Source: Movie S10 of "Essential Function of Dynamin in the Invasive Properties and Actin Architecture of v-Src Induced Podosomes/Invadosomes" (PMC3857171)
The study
The authors ask what the large GTPase dynamin does at invadosomes, actin-based adhesion structures that can degrade extracellular matrix. They use mouse embryonic fibroblasts transformed with v-Src, which form invadosomes singly or grouped in rings (rosettes).

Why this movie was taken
It is part of the basic description of dynamin at invadosome rings in live cells. The caption names an invadosome ring seen with GFP-cortactin (cortactin is an actin regulatory protein) and dyn2-pTRFP (dynamin 2 fused to a red fluorescent protein). The cells are probably dynamin 1 knockout fibroblasts that keep dynamin 2, as in the matching figure; the caption does not say. No drug or light inactivation is mentioned. There are three unlabelled panels: judging by the colours, left is GFP-cortactin in grey, middle is dyn2-pTRFP in grey, right is the merge (cortactin green, dynamin red). Wide-field fluorescence, 0.033 Hz (about 30 s per frame), 61 frames, so about 30 min if every frame is one time point. No clock or scale bar is visible.

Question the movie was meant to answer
Where are dynamin 2 and cortactin relative to each other at the ring, and how do the ring and the two signals behave over time?

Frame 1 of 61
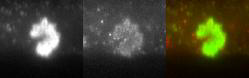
Src-transformed fibroblasts build invadosomes on the membrane facing the substrate: columns of branched actin with adhesion and signalling proteins around them, able to direct proteases onto the matrix. From other work, v-Src phosphorylates scaffolds such as Tks5 and cortactin, cortactin promotes and stabilises Arp2/3-branched actin, and rosettes expand because new units assemble at the outer rim while older ones disassemble inside. Dynamin 2 can bind cortactin's SH3 domain through its proline-rich tail. It is a membrane-severing GTPase in endocytosis, but it also interacts with actin, so its location and timing here bear on which role it plays. No perturbation is mentioned; the movie follows both proteins as the ring behaves on its own.

The rosette is already assembled, close to what is probably the cell margin, since cytoplasmic signal drops away just beyond it. Cortactin is concentrated in a thick, open, C-shaped band with a lobed outer edge, probably crowded invadosomes that wide-field imaging cannot separate. Dynamin 2 is enriched over the same footprint, but more weakly and in fine grains that extend into the cortactin-poor interior. Its brighter puncta at the open side and beyond are possibly endocytic sites or vesicles. One frame cannot tell whether the C is growing, closing or breaking up.

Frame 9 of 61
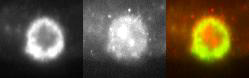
The rosette closes and then grows into a clearly larger, hollow ring in about four minutes. The arms of the C converge within the first 30 s or so and are joined by frame 4. Cortactin then thins in the middle while the rim moves outward on both sides, so the rosette ends nearly 30% wider and its outline covers roughly half again as much area. This fits the known pattern of new invadosomes assembling at the periphery as inner ones lose their branched actin [PMC4382279], rather than fixed units sliding apart, though single units are not resolved.

Dynamin 2 does not clear with cortactin. A few bright puncta sit in the closing gap at frame 3, so dynamin-rich membrane may be enclosed as the arms meet. Dynamin then stays over the rim and also collects inside, as a small central patch at frames 6 and 7 that spreads or fades, then as two stronger patches by frame 9. The cytoplasm and even the background outside the cell brighten too, so the overall rise is mostly exposure or display; the interior enrichment over the rim is the sounder result. Dynamin 2 may be retrieving membrane where invadosomes have just disassembled, but membrane folds or vesicles above the ring could give the same signal.

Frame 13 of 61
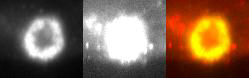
The rosette now holds itself as a steady ring while dynamin 2 inside it fluctuates. Cortactin stays in a closed band around a cortactin-poor centre, and over two minutes the ring widens only slightly, becoming less even, with a thinner upper arc. A ring that keeps its form while reshaping locally suggests that assembly and disassembly nearly balance along the rim, though turnover itself is not visible.

Dynamin 2's interior pool comes and goes within single 30 s frames: the two patches shrink to one small spot at frame 10, and a broad central patch stands above the rim at frame 12. The whole-rosette surges at frames 11 and 13 saturate and the cytoplasm brightens too, so exposure, display or focus may contribute, and they cannot be read as recruitment. Because the cortactin hole barely changes meanwhile, my link between interior dynamin and recent invadosome disassembly is weakened; membranes or vesicles moving through focus are as likely. Large dynamin 2 clusters beside the ring from frame 11 carry little cortactin, probably endosomal or vesicular.

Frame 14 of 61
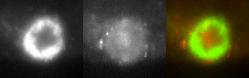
The rosette's cortactin scaffold persists essentially unchanged over these 30 s, a closed band still thickest along its lower and left arcs, so the invadosome ring is not coming apart. The dynamin 2 signal collapses from saturation to a dim disc, but the surrounding cytoplasm darkens with it. Most of this drop is therefore probably exposure, display scaling or focus, and does not show dynamin leaving the ring.

The unsaturated view is more informative: dynamin 2 covers the whole rosette footprint, with a modest grainy excess in the cortactin-poor centre. Cortactin stays hollow in the same wide-field view, so blur from the rim is unlikely to explain all of the interior dynamin. Some is probably on membrane enclosed by the ring, though a different focal plane could contribute. The large clusters beside the ring have given way to faint haze and a few sharp puncta at its outer edge with little cortactin, consistent with mobile vesicles or endocytic sites.

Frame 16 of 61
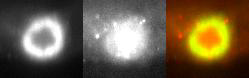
The rosette keeps its diameter over this minute while its actin rim becomes more even. The lower right arc first loses some cortactin, then the weak right side recovers until the band is more uniform, with the upper arc still the thinnest part. Cortactin-rich invadosomes were probably added or reinforced along the thin right side, so balance along the rim is dynamic. The band's edges have been softening since early in the movie, so defocus exaggerates how smooth the rim looks, although it does not readily explain the redistribution between arcs.

Dynamin 2 again stands highest over the cortactin-poor centre at frame 15, then saturates across most of the footprint at frame 16. The cytoplasm rises with it, and brighter scaling of frame 14's modest central excess could look much the same, so this is not evidence of a recruitment burst. What recurs is the central bias. Sharp dynamin 2 puncta around the ring mostly change position between frames, including one at the lower rim visible only at frame 15, as expected for short-lived endocytic sites or moving vesicles.

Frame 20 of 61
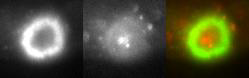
The rosette keeps its closed cortactin band through these two minutes, while dynamin 2 inside it resolves into compact structures that keep rearranging. Cortactin shifts back toward the lower and left arcs, the left rim edges slightly outward and the hole becomes more oval. This suggests continued uneven assembly and loss along the rim, although these changes are small.

Once the saturation of frame 16 lifts, dynamin 2 shows as an elongated cluster at frame 17, two main spots at frame 18, one broad patch at frame 19, then a patch with a neighbouring spot. These stand out even as the cytoplasm dims, so exposure or blur from the rim cannot explain them. They probably mark dynamin on vesicles, endosomes or clustered endocytic sites within the ring; merging and splitting cannot be distinguished from replacement at 30 s sampling. Dynamin over the cortactin band remains weak and diffuse. Clusters outside also change position or appearance, and one looks hollow at frame 18, favouring an endosome, though defocus could mimic this.

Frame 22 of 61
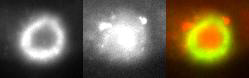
The rosette's actin rim is being redistributed while the ring stays closed. Cortactin thins along the upper arc and fills a slight notch in the lower right arc, so the lower band becomes more continuous and the hole slightly pointed at the top. Local assembly and loss probably continue. The outline spreads a little further outward, though with the rim this soft part of that gain may be blur.

Dynamin 2's compact interior structures disappear within 30 s, leaving a faint streak at frame 21. Because the cytoplasm stays similar and bright puncta appear at the outer edge, this is a local loss, probably vesicles or endosomes leaving focus or dispersing. At frame 22 the centre saturates, but the cytoplasm brightens too, so only the central bias is secure, not its apparent size.

Outside, a small dynamin 2 punctum beside the left rim holds its place across both frames, fitting a plasma-membrane endocytic site, while the upper-left structure changes from a compact spot to an elongated cluster, more like endosomal membrane. Neither carries obvious cortactin enrichment.

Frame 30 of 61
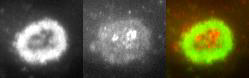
The rosette is remodelling from the inside: its cortactin-poor centre extends leftward as the ring becomes a wider oval. At frame 26 cortactin still fills much of the lower-left interior; by frames 29 and 30 this has thinned to faint strands, while the left rim bulges slightly outward. This again fits loss of inner invadosomes with assembly at the rim. The outline now encloses about twice the area it had at the start but has stopped gaining, so the left bulge mostly changes its shape. The scalloped edge and interior strands appear abruptly at frame 26, probably because focus improved, so they need not be new.

Dynamin 2's interior bias first moves off centre, toward the upper left at frames 24 and 25. It then lies in compact clusters in and beside the hole while cortactin is sharp, so out-of-focus vesicles above the ring are a weaker explanation. A branching cluster at the upper right at frames 26 and 27 has become two by frame 30, one in the left part of the hole. These are probably endocytic or membrane-remodelling sites near the ventral surface. The whole-field surge at frame 29 hides how they rearranged. Over the actin rim, dynamin remains weaker and diffuse.

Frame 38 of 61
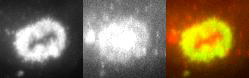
The rosette now refills its centre instead of widening. Cortactin pushes inward from the upper and lower arcs, first as a lobe from the upper arc at frame 34, and by frames 37 and 38 the hole is an oblique slit with less than half the open area of frame 31, while the outer perimeter barely moves. Branched actin is therefore probably assembling again inside the ring, although inward spread of existing invadosomes could contribute; the rim is about equally sharp at both ends, so a focal shift is a weaker explanation. The inner clearing I described at frame 30 was thus reversible, not a step in steady outward expansion. A short cortactin streak lies just below the ring at frame 31, and a small spot persists there from about frame 33, possibly a separate invadosome.

Dynamin 2 keeps rearranging in the interior: two clusters give way to scattered puncta in 30 s, then to new clusters that differ at frames 34, 35 and 37. They lie mostly in or beside the shrinking gap, suggesting active membrane there rather than dynamin driving the actin band. The saturated frame 38 coincides with brighter cytoplasm, so it does not establish recruitment.

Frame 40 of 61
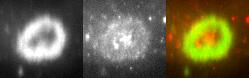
The rosette rearranges its inner actin in this minute and reopens only partly. By frame 39 cortactin thins at the two ends of the slit but fills in between, leaving two pockets separated by a bridge, with no more open space than before. By frame 40 the bridge has weakened and the right pocket has widened, indented from the lower arc, while the outer perimeter changes little. Some branched actin inside probably disassembled as other parts assembled. The band is also softer at frame 40, so blur may account for part of the bridge's fading and for the smooth rim, including the filled notch at lower right.

Dynamin 2's saturation at frame 39 and its fall at frame 40 follow the cytoplasm, so neither shows recruitment or release. Once unsaturated, dynamin 2 forms two irregular clusters, mostly within the cavity, and a weaker haze over the actin rim. These are probably membrane-remodelling sites or vesicles, but crisp dynamin puncta alongside blurred cortactin leave their height above the substrate uncertain.

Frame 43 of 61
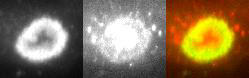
The rosette keeps its actin band closed while the weaker cortactin network inside it changes every 30 s. Strands divide the cavity into small pockets at frame 41, when the interior is at least as filled as at any time since frame 38; a more even haze covers its upper right above a dark slit at frame 42; and by frame 43 the centre is clearer, with a lobe projecting from the left arc in place of the indentation from below. Branched actin is probably assembling and disassembling locally inside. The strands sharpen together with the rim at frame 41, so some may have been present but blurred before.

Dynamin 2 holds a compact, reshaping cluster in the right part of the cavity from frames 40 to 42, even as cortactin strands or haze occupy part of it. This suggests a membrane site lasting at least a minute, not strictly confined to cortactin-free gaps. At frame 42 more puncta gather along the upper-left outer edge. Saturation at frame 43 again accompanies brighter cytoplasm, so it is not evidence of recruitment. The small cortactin spot below the ring fades markedly by frame 43, possibly a separate invadosome disassembling or defocusing.

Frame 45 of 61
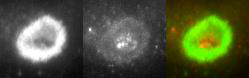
The rosette's interior is partly refilling again, and the cortactin-poor space is shifting toward the lower arc. Cortactin haze spreads across the upper cavity at frame 44 and remains at frame 45, while the left lobe broadens into the band and the darkest part of the hole sits low. Branched actin probably assembles in the upper interior as some is lost below. Vertically stretched puncta at frame 44 point to an optical disturbance, but the asymmetry outlasts it.

Dynamin 2's central bias survives as the whole-field brightness falls, and by frame 45 it resolves into an irregular group of puncta, brightest at the lower left of the cavity and mostly where cortactin is lowest. This again favours membrane-remodelling sites or vesicles in the actin-poor space, with only weak, diffuse dynamin over the rim. Saturation hides whether the sites moved there or formed anew. Outside, a dynamin punctum beyond the left rim stays nearly in place for the minute, possibly a plasma-membrane endocytic site.

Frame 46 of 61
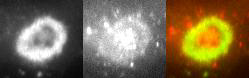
The rosette reopens its upper interior within 30 s, so the downward shift of the cortactin-poor space that I described at frame 45 was brief. Cortactin thins beneath the upper arc and the cavity becomes rounder, with a weak central island largely surrounded by a darker groove. The outer perimeter hardly moves. Inner branched actin is probably being lost beside the rim while some remains or reassembles in the middle, although the crisper band means that a focal change may contribute. Small cortactin spots below the ring brighten again, which fits either renewed invadosomes or better focus.

Dynamin 2 saturates over the cavity, but the cytoplasm brightens too, so only its central bias is secure; whether the frame 45 puncta moved or multiplied is hidden. Outside, the dynamin structure beyond the left rim persists, while prominent puncta appear at the upper-left and lower edges with little cortactin. These are possibly endocytic sites or vesicles, some perhaps revealed only by the brighter signal.

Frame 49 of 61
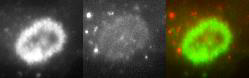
The rosette briefly organises its two proteins into complementary patterns around a cortactin cluster that outlasts the arrangement. At frame 47 cortactin condenses into a compact island in the cavity, and dynamin 2 encircles it, with a dimmer centre over the island and a brighter lobe to its lower left. This hole within a bright signal is the clearest evidence yet that the interior dynamin is not blur from actin-rich areas. Dynamin-rich membrane probably surrounds an invadosome cluster there, although a vesicle group or a defocused vesicle could give a similar outline.

At frame 48 the dynamin ring has broken into irregular clusters, but they still lie beside the island, mainly to its left, and dynamin stays lower over it. By frame 49 the island remains in nearly the same place and forms part of a cortactin bridge separating two pockets; the lower-left arc has thickened, probably through local actin assembly, while almost all interior dynamin clusters are gone. The cytoplasm dims too, but puncta beyond the left rim stay bright, so much of this is local loss, by dispersal, departure or defocus. Neither the closed rim nor the island depends on those clusters persisting.

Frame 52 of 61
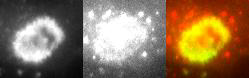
The rosette begins to shift leftward while its inner actin changes sides. Over 90 s the lower right edge withdraws and the left edge advances, moving the whole outline by about 6% of its width, while the small cortactin spots below the ring stay in place. This is therefore movement of the rosette over the substrate, not of the field, probably by biased assembly and loss. Inside, the cortactin bridge survives to frame 50, then the pockets merge into a clearer cavity at frame 51 with the island persisting as a compact spot, still where it was at frame 47. By frame 52 haze fills the left and centre, leaving a cortactin-poor crescent inside the upper-right arc, and the heavy lower-left arc has evened out. Focus is similar across these frames, so cortactin probably was lost and regained inside.

Dynamin 2 forms only isolated interior puncta: one at the inner edge of the upper arc at frame 50, another at the cavity's left margin at frame 51. Each appears in a single frame, as expected for short-lived endocytic sites or passing vesicles. The remaining signal is a weak, diffuse disc, so the central bias is intermittent. Saturation at frame 52 accompanies brighter cytoplasm and does not show recruitment. Two puncta beyond the left rim stay nearly in place, favouring stable membrane sites.

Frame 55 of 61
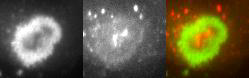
The rosette keeps shifting leftward, by a few percent of its width, and its cortactin-poor space moves with it, so the left-sided filling I described at frame 52 was temporary. By frame 53 cortactin covers the upper-right crescent while the left interior clears. The compact cortactin spot in the cavity barely moves; as the right side of the ring draws toward it, it comes to lie at the cavity's right and blends into cortactin there by frame 54. An inner cluster that stays put while the ring moves past suggests that it is anchored to the substrate like an invadosome. At frame 55 the cavity is an oblique, two-lobed slot, while the outer edge dents at the upper left and protrudes at the lower left. Branched actin was probably assembled and lost at different places inside an otherwise lasting ring. One of the small cortactin spots below fades, possibly a separate invadosome disassembling.

Dynamin 2 keeps a bias toward the centre and upper interior at frame 53. After frame 54's saturation, two compact clusters remain along the slot at frame 55, despite the dimmer cytoplasm. Their return supports intermittent membrane sites or vesicles in the cavity, although puncta outside are also stretched, so the clusters' elongation is probably optical. Dynamin over the cortactin band stays weaker and diffuse.

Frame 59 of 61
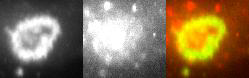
The rosette keeps its closed actin rim and its slow leftward shift while its interior opens and partly refills again. Cortactin's two-lobed slot becomes one cavity at frame 56 that reaches toward the upper right by frame 57. Strands then appear inside, and by frame 59 haze fills the left interior, leaving a pocket at the upper right beside an inward lobe from the lower-right arc. Branched actin probably reassembles inside, although the thinner, crisper rim at frame 58 suggests better focus helps reveal it. A small cortactin spur also becomes clear at the left outer edge from frame 58, possibly local actin assembly at the advancing side.

Dynamin 2's clusters shrink to small spots at frame 56 and nearly vanish by frame 57 while puncta outside stay bright, a local loss. A central patch and a lower spot show at frame 58, but the cytoplasm brightens, and frame 59 saturates. Saturation there spans the cortactin-filled left interior more than the emptier pocket, so dynamin does not simply fill cortactin-free space. Faint dynamin also overlies the cortactin spot below the ring, in broadly the same proportion to cortactin as over the rim; this would fit single invadosomes and rim carrying both proteins, but also bleed-through from the cortactin channel.

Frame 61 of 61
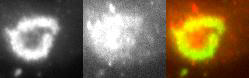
The rosette ends with its interior clearing again and its rim weakening on one side. Over this minute cortactin haze thins in the left and central cavity, so the refilling I described at frame 59 was brief. The lower-right lobe becomes an upright arm, and by frame 61 only a weak cortactin bridge joins it to the upper arc, while the right edge below that arc draws inward. Branched actin there was probably lost faster than it was replaced; whether the ring would open is unknown. The left spur persists and thickens at its base, supporting local actin assembly. Loss on the right and gain on the left continue the leftward shift, which since frame 49 amounts to about 15% of the rosette's width, with the small cortactin spots below still in place.

Dynamin 2 at frame 60 is a grainy excess over the left and central interior, spreading onto the left rim. Frame 61 is brighter relative to the rest of the field's range and partly saturated, so it shows no recruitment. The puncta above rearrange and one beside the ring vanishes, consistent with mobile vesicles or short-lived endocytic sites.

Over the whole movie, cortactin marks a lasting, remodelling actin band, whereas dynamin 2 covers the whole footprint, band included, and concentrates intermittently inside. Severing, actin regulation or both could explain that; localisation alone cannot decide.

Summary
The rosette is an actin-based adhesion that lasts while its parts are continually remodelled. Cortactin marks its branched-actin-rich band; dynamin 2, which can sever membrane and influence actin, covers the whole footprint and gathers unevenly inside. The C-shaped band closed within about 1.5 min, became a hollow ring by 4 min, and roughly doubled its area by about 12 min, most of the later gain on its left side, as inner cortactin thinned. This fits peripheral assembly with inner disassembly, as known for rosettes [PMC4382279]. It became an oval by about 14.5 min without growing further. Afterward the closed rim persisted while the interior repeatedly filled and cleared: it filled from about 15 to 19 min, stayed partly filled to 20 min, and later changed within 30–60 s. From 24 to 30 min the ring moved leftward, grew a left spur and weakened at the upper right. Dynamin 2 formed compact interior clusters that rearranged or vanished between 30 s frames, probably endocytic or membrane-remodelling sites or vesicles. Whole-field surges also brighten the background outside the cell, so they reflect exposure or display, not recruitment.

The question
The movie answers this partly. Both proteins occupy the rosette, but differently: cortactin concentrates in the band, whereas dynamin 2 lies diffusely over the whole footprint, about 2–3 times the nearby cytoplasm over the band, and intermittently accumulates inside. The interior bias is absent in frames 1–2, clear in frames 17–20, 30, 40 and 47 (interior about 40% above the band at frame 20), and nearly lost at frame 49. Cortactin closes, expands and remodels over minutes, with inner strands changing faster; dynamin clusters change within 30–60 s. The study's other rings agree: with GFP-actin, dynamin masses inside the ring and is fainter over it; with GFP-paxillin, dynamin fills the footprint and puncta line its inner edge. There dynamin is low in neighbouring cytoplasm with similar GFP signal, so bleed-through does not explain that footprint; here it remains possible for part of the signal over the band. Saturated frames such as 16 and 61 are unreliable for dynamin amount. Wide-field imaging cannot fix the clusters' height or resolve dynamin at single invadosomes, and localisation cannot establish dynamin's function.

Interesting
1. Inner cortactin clears and returns within about a minute (frames 50–52, 58–60) at broadly similar focus. Rosette interiors may stay competent to assemble actin instead of being spent. Moderately sure; test with TIRF of an F-actin probe and photobleaching of rim and interior.

2. Dynamin 2 surrounds a cortactin island at frame 47 and flanks it at frame 48, then disperses, while the island persists in nearly the same place to about frame 54. Membrane remodelling might accompany the founding of an inner invadosome cluster without being needed to maintain it. Low confidence, because this is one clear episode; test with faster two-colour TIRF, clathrin and membrane markers, and time-lagged correlation against a GTPase-defective dynamin.

3. Between frames 49 and 61 the rosette shifts leftward by about 15% of its width while the small cortactin spots below stay within a few percent of that width. The rosette probably translocates by biased assembly and loss, not stage drift; the inner island also stays put as the ring moves past it. Fairly sure of the movement, less of its mechanism; test by imaging with substrate fiducials and fluorescent matrix, and by photobleaching or photoconverting actin to distinguish turnover from sliding.

